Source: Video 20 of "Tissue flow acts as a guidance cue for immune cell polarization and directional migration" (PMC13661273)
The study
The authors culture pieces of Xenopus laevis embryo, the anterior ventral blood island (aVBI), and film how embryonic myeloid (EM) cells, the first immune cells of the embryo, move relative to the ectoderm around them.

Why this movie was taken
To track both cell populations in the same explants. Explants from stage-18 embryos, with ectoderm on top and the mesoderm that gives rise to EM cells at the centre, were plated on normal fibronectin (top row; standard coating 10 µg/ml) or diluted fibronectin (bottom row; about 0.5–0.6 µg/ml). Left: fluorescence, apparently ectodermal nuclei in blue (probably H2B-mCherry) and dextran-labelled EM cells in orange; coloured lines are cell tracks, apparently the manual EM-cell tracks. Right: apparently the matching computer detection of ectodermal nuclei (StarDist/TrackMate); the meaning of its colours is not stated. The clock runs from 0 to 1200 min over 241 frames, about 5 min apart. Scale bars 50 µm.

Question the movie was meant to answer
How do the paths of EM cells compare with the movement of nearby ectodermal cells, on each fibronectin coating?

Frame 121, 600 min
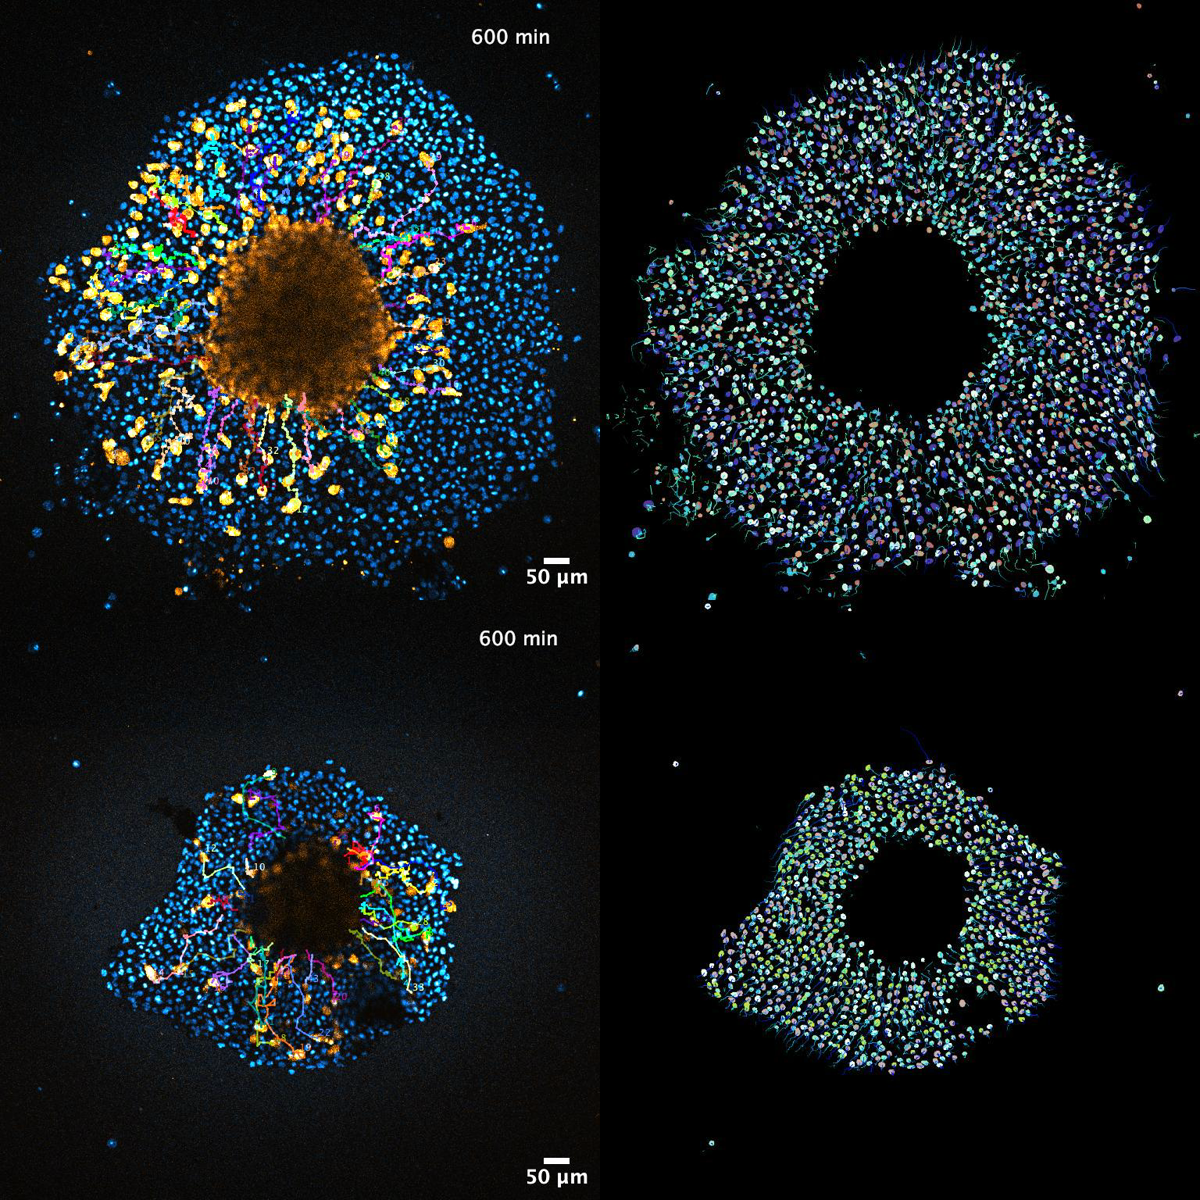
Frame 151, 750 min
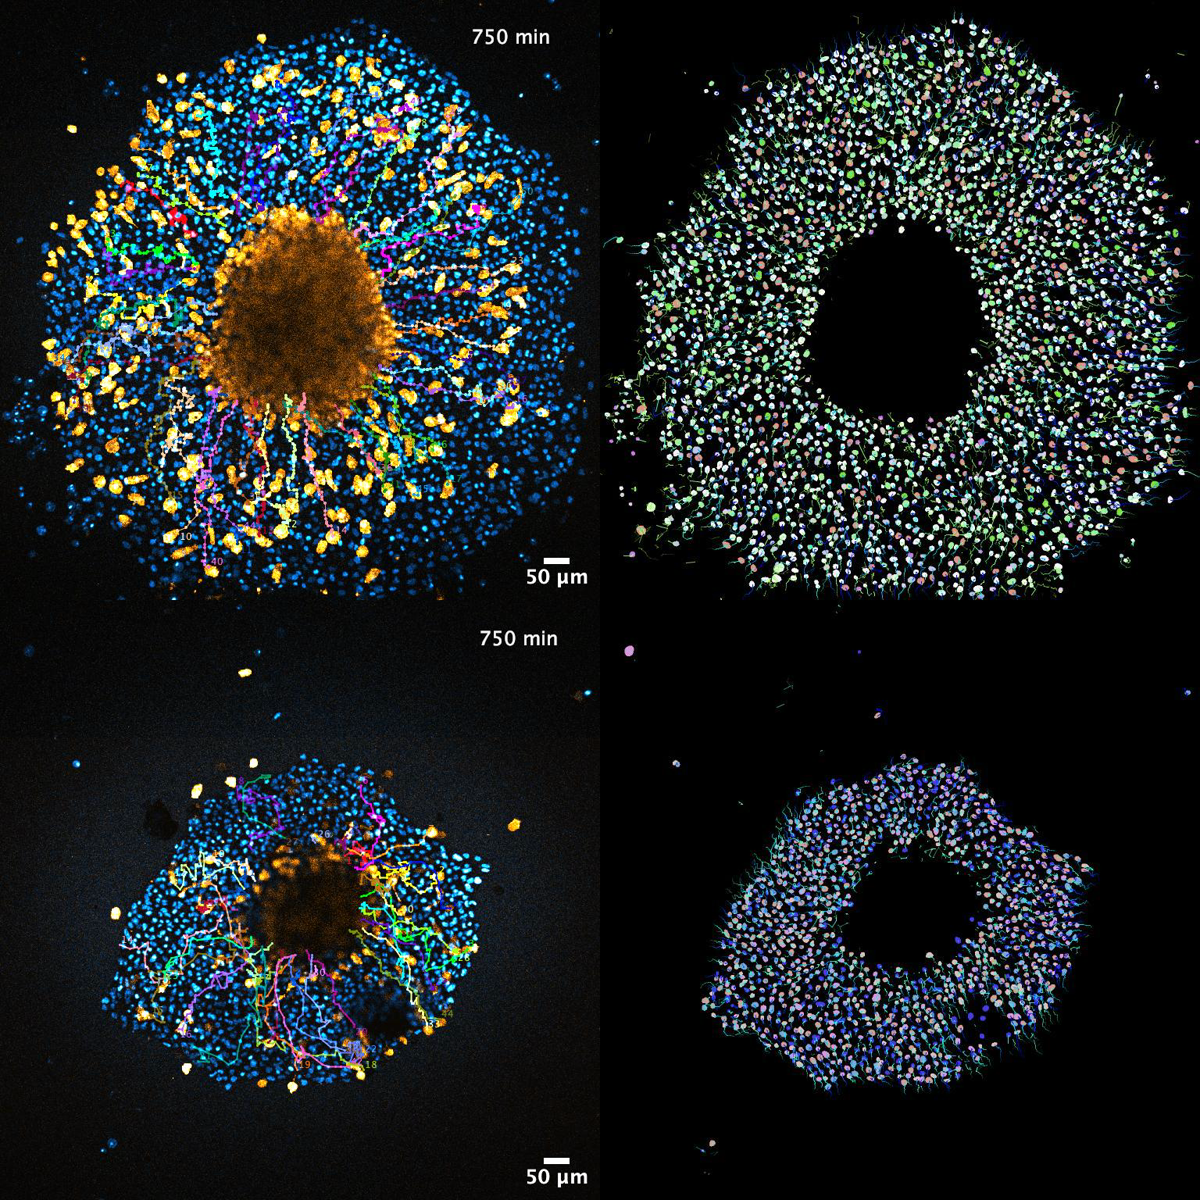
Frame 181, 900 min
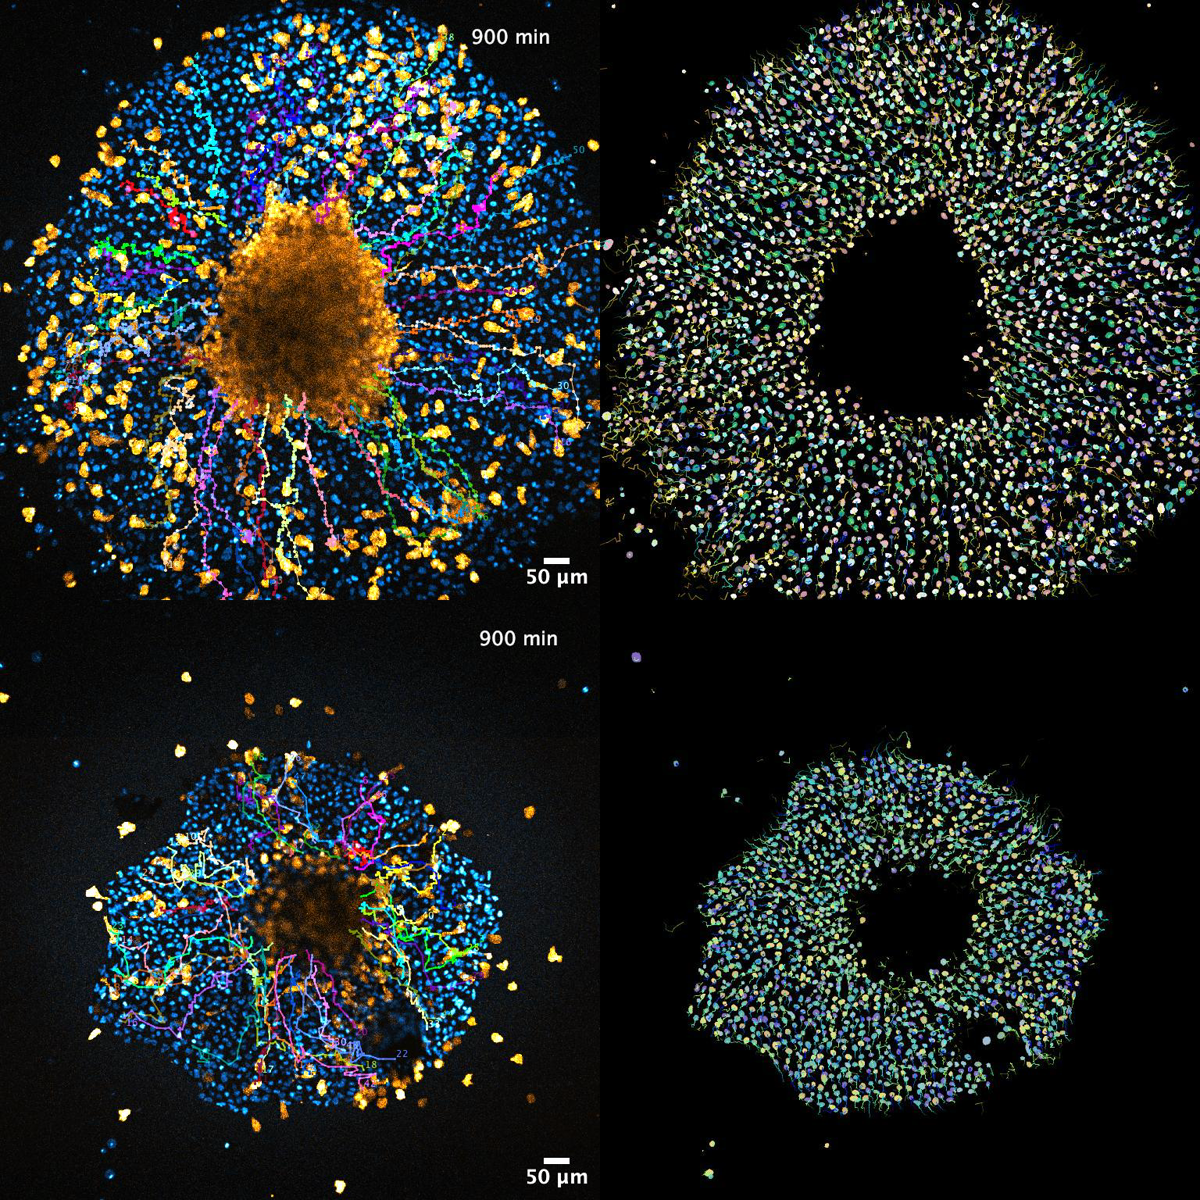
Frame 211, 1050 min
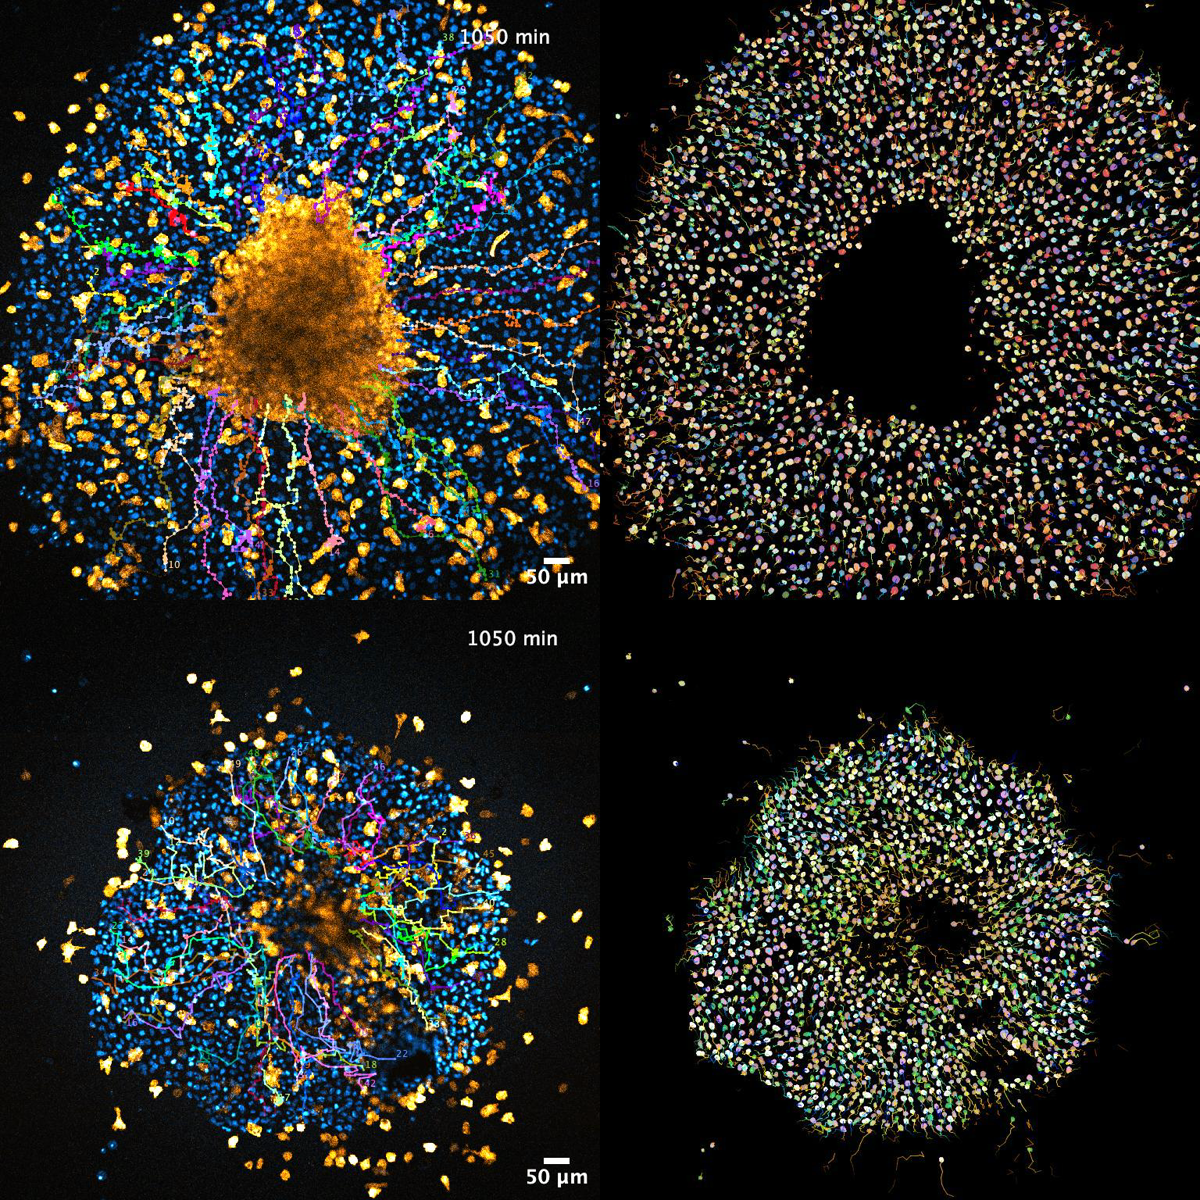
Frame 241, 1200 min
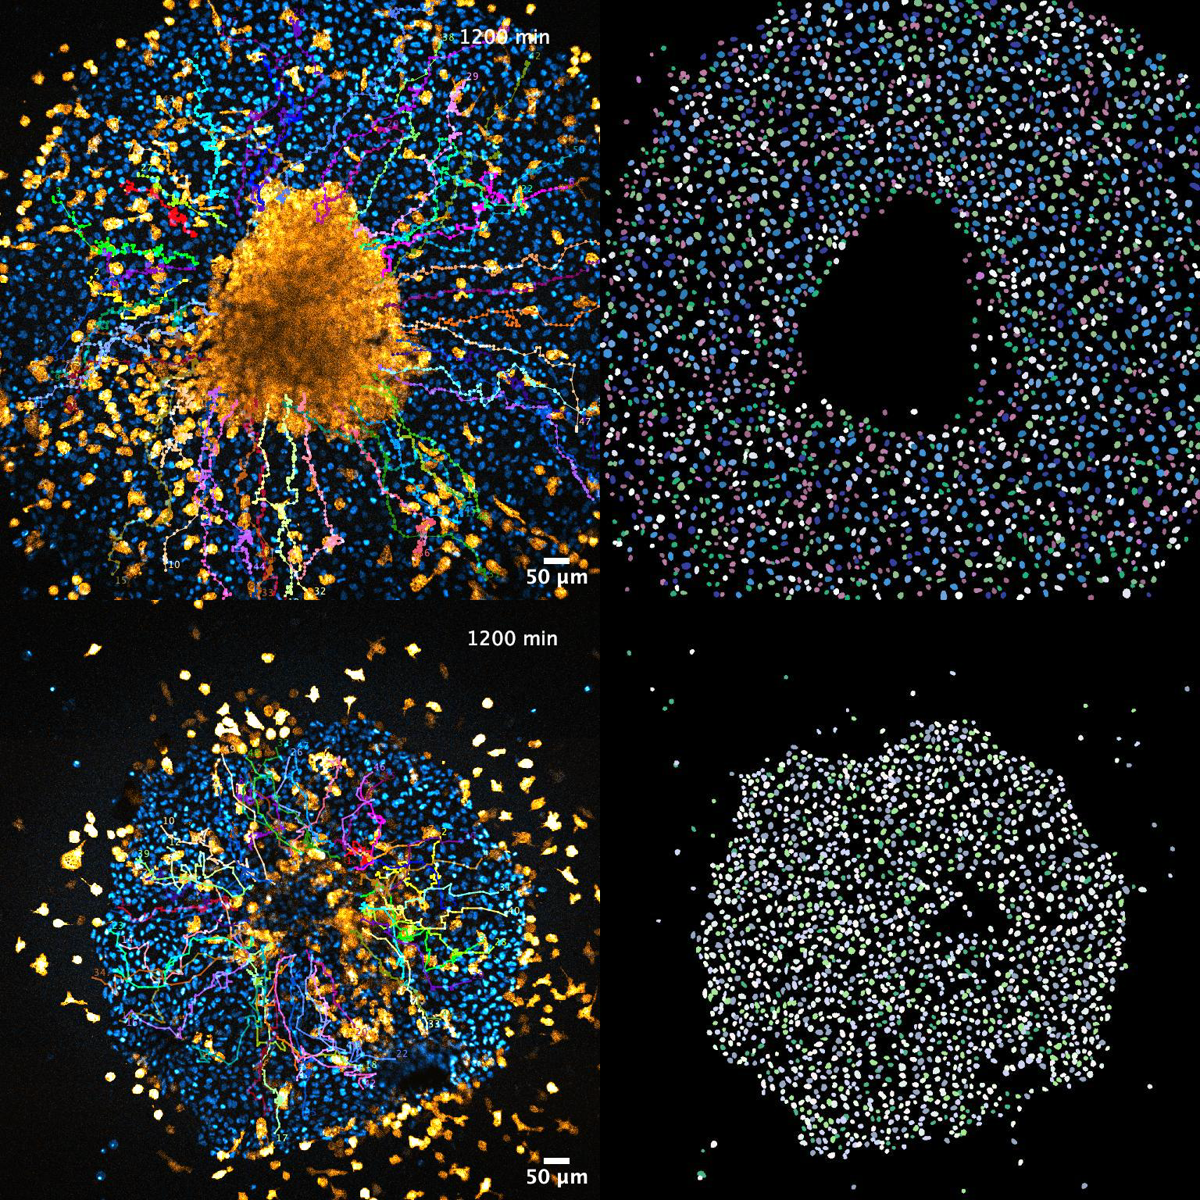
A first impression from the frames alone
EM cells exit unevenly, with the greatest numbers gathering on one side of the explant. Seen: cells outside appear on several sides, but by about 925-1060 min they are much more numerous beyond the lower-right margin, and by 1200 min they form a dense arc along the lower sides. Some carry pointed protrusions. EM cells also first emerged toward the right side of this core. Inference: exit may follow early release and a short path to the edge, since the collar is narrower on sparse coating, and need not show a direct effect of low fibronectin on EM invasion. Local edge permeability or drift of loose cells in the medium could also favour one side.

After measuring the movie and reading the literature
Immune cells leave one explant unevenly
In one frog-embryo tissue piece on sparse fibronectin, about twice the expected share of early immune cells (21 of 58 at 900 min) lay outside one stretch of the edge, beside a dark patch of tissue, but cells left on all sides, the bias weakened later, and a second sparse-coating piece had no clear excess beside its own dark mound.

The link between the exits and a dark tissue patch, my leading explanation, failed its only repeat. In the second diluted explant (Video 13), which has a clear dark mound at its top edge, 13 of 86 outside cells lay beside the mound against 15.5% of the edge (p 0.58; 0.16-0.58 over five frames). What follows therefore describes one explant.

There, embryonic myeloid (EM) cells do leave unevenly. I outlined the ectoderm from its nuclei and counted orange cells outside. Numbers rise from 20 at 750 min to 184 at 1200 min; the lower-right quadrant holds 27 of 58 at 900 min and 72 of 184 at 1200 min. A 60-degree window there, chosen after looking, has 2.2 times its share by edge length at 900 min and 1.5 times at 1200 min. The bias is moderate: cells leave on all sides, a second peak at the top matches it by 1200 min, and close to the edge only one of five times differs from even.

The proposed reason, early release and a short path, is not supported, though a weak effect of path length is not excluded. The widest collars do have few exits, but the narrowest collar is at the upper right, and the hot margin lies beyond a collar of average width. The first EM cells also emerge at the upper right. Neither collar width, edge advance nor EM number predicts exits in a rotation test, which is weak with one explant. Fluid drift is unlikely, because outside cells move outward in all eight sectors.

What coincides is a dark, nucleus-poor patch in the lower-right collar, present before most EM cells emerge. By eye, five tracks run to its flank, and dim cells line the margin beside it from about 870 min. Later the core itself streams that way, an alternative source of the excess. That the patch holds or funnels cells is untested; that it is cement gland, which adjoins the aVBI in the embryo, is a guess. The normal-fibronectin explant first released EM cells away from its dark patch, and the few cells outside other explants did not cluster by theirs.

The paper stops EM tracks at the edge; its peer review file mentions escape outside only for cell shape. I found no count of exits by angle there or in the searches, but no figure images were available. The finding is real, small and so far limited to one explant; no effect of fibronectin on exit is shown. A test would mark the embryonic axis before plating and count edge crossings by angle in many explants.

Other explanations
1. Chance, contact between EM cells, or other single-explant heterogeneity, about 25%: cannot be excluded; one explant, 12 rotations, post hoc window. 
2. Late supply from the core streaming lower right, about 20%: for, rho 0.49-0.51 with collar EM number at 800-950 min; against, rotation p 0.17, and the excess was present at 750-850 min, before the visible stream. 
3. Narrow collar/short path (first reader), about 10%: for, the widest collars at 700 min (139 and 124 px, 180-240 deg) had only 2 cells each outside at 900 min, and rho is -0.40, the predicted sign; against, rotation p 0.42, the narrowest collar (61 px, 30-60 deg) had 4 cells, and hot sectors at 270-330 deg have average collars (102-104 px) with 21 cells, while 240-270 deg has 106 px and 2 cells. 
4. Early release on that side, about 4%: against, first EM cells emerged upper right, and collar EM number at 600-750 min does not predict exits at 900 min (rho -0.20, p 0.67). 
5. Faster edge or ectodermal flow there, about 4%: rho 0.37 at 900 min, p 0.50; flow arrows show no clear convergence, judged by eye. 
6. Medium drift, about 2%: outside cells move outward in 8 of 8 sectors (0.35-1.23 px/frame, fastest at lower right). The overall mean is slightly rightward (+0.32 px/frame), weighted by where cells lie; links are nearest-neighbour and unvalidated.

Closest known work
PMC13661273 (source, opened) is nearest: same explants, escape at the edge and disordered migration on low fibronectin; what is left as new is only the angular count of exits in one explant. PMC12264731 (opened, passage): macrophages entering confinement become persistent; entry rather than exit, in vitro. PMC13607135 (opened, passages): counts Xenopus myeloid cells leaving the aVBI in whole embryos; no explant edge or angle. PMC3157588 (opened, passages): grafts anterior ventral midline tissue 'absolutely adjacent to the newly forming cement gland'; supports only that a cement gland could lie in such explants. PMC9271085 (search listing only): commentary on macrophage invasion.

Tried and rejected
Collar width, edge advance and EM number as predictors by 30-deg sector: none passed a rotation test, which has little power. Medium drift: not supported. Excess beside the mound in Video 13: not found; the first count there was discarded because the label mask hid the top cells, and was redone. First flow script failed; the replacement shows general outward flow, not quantified.

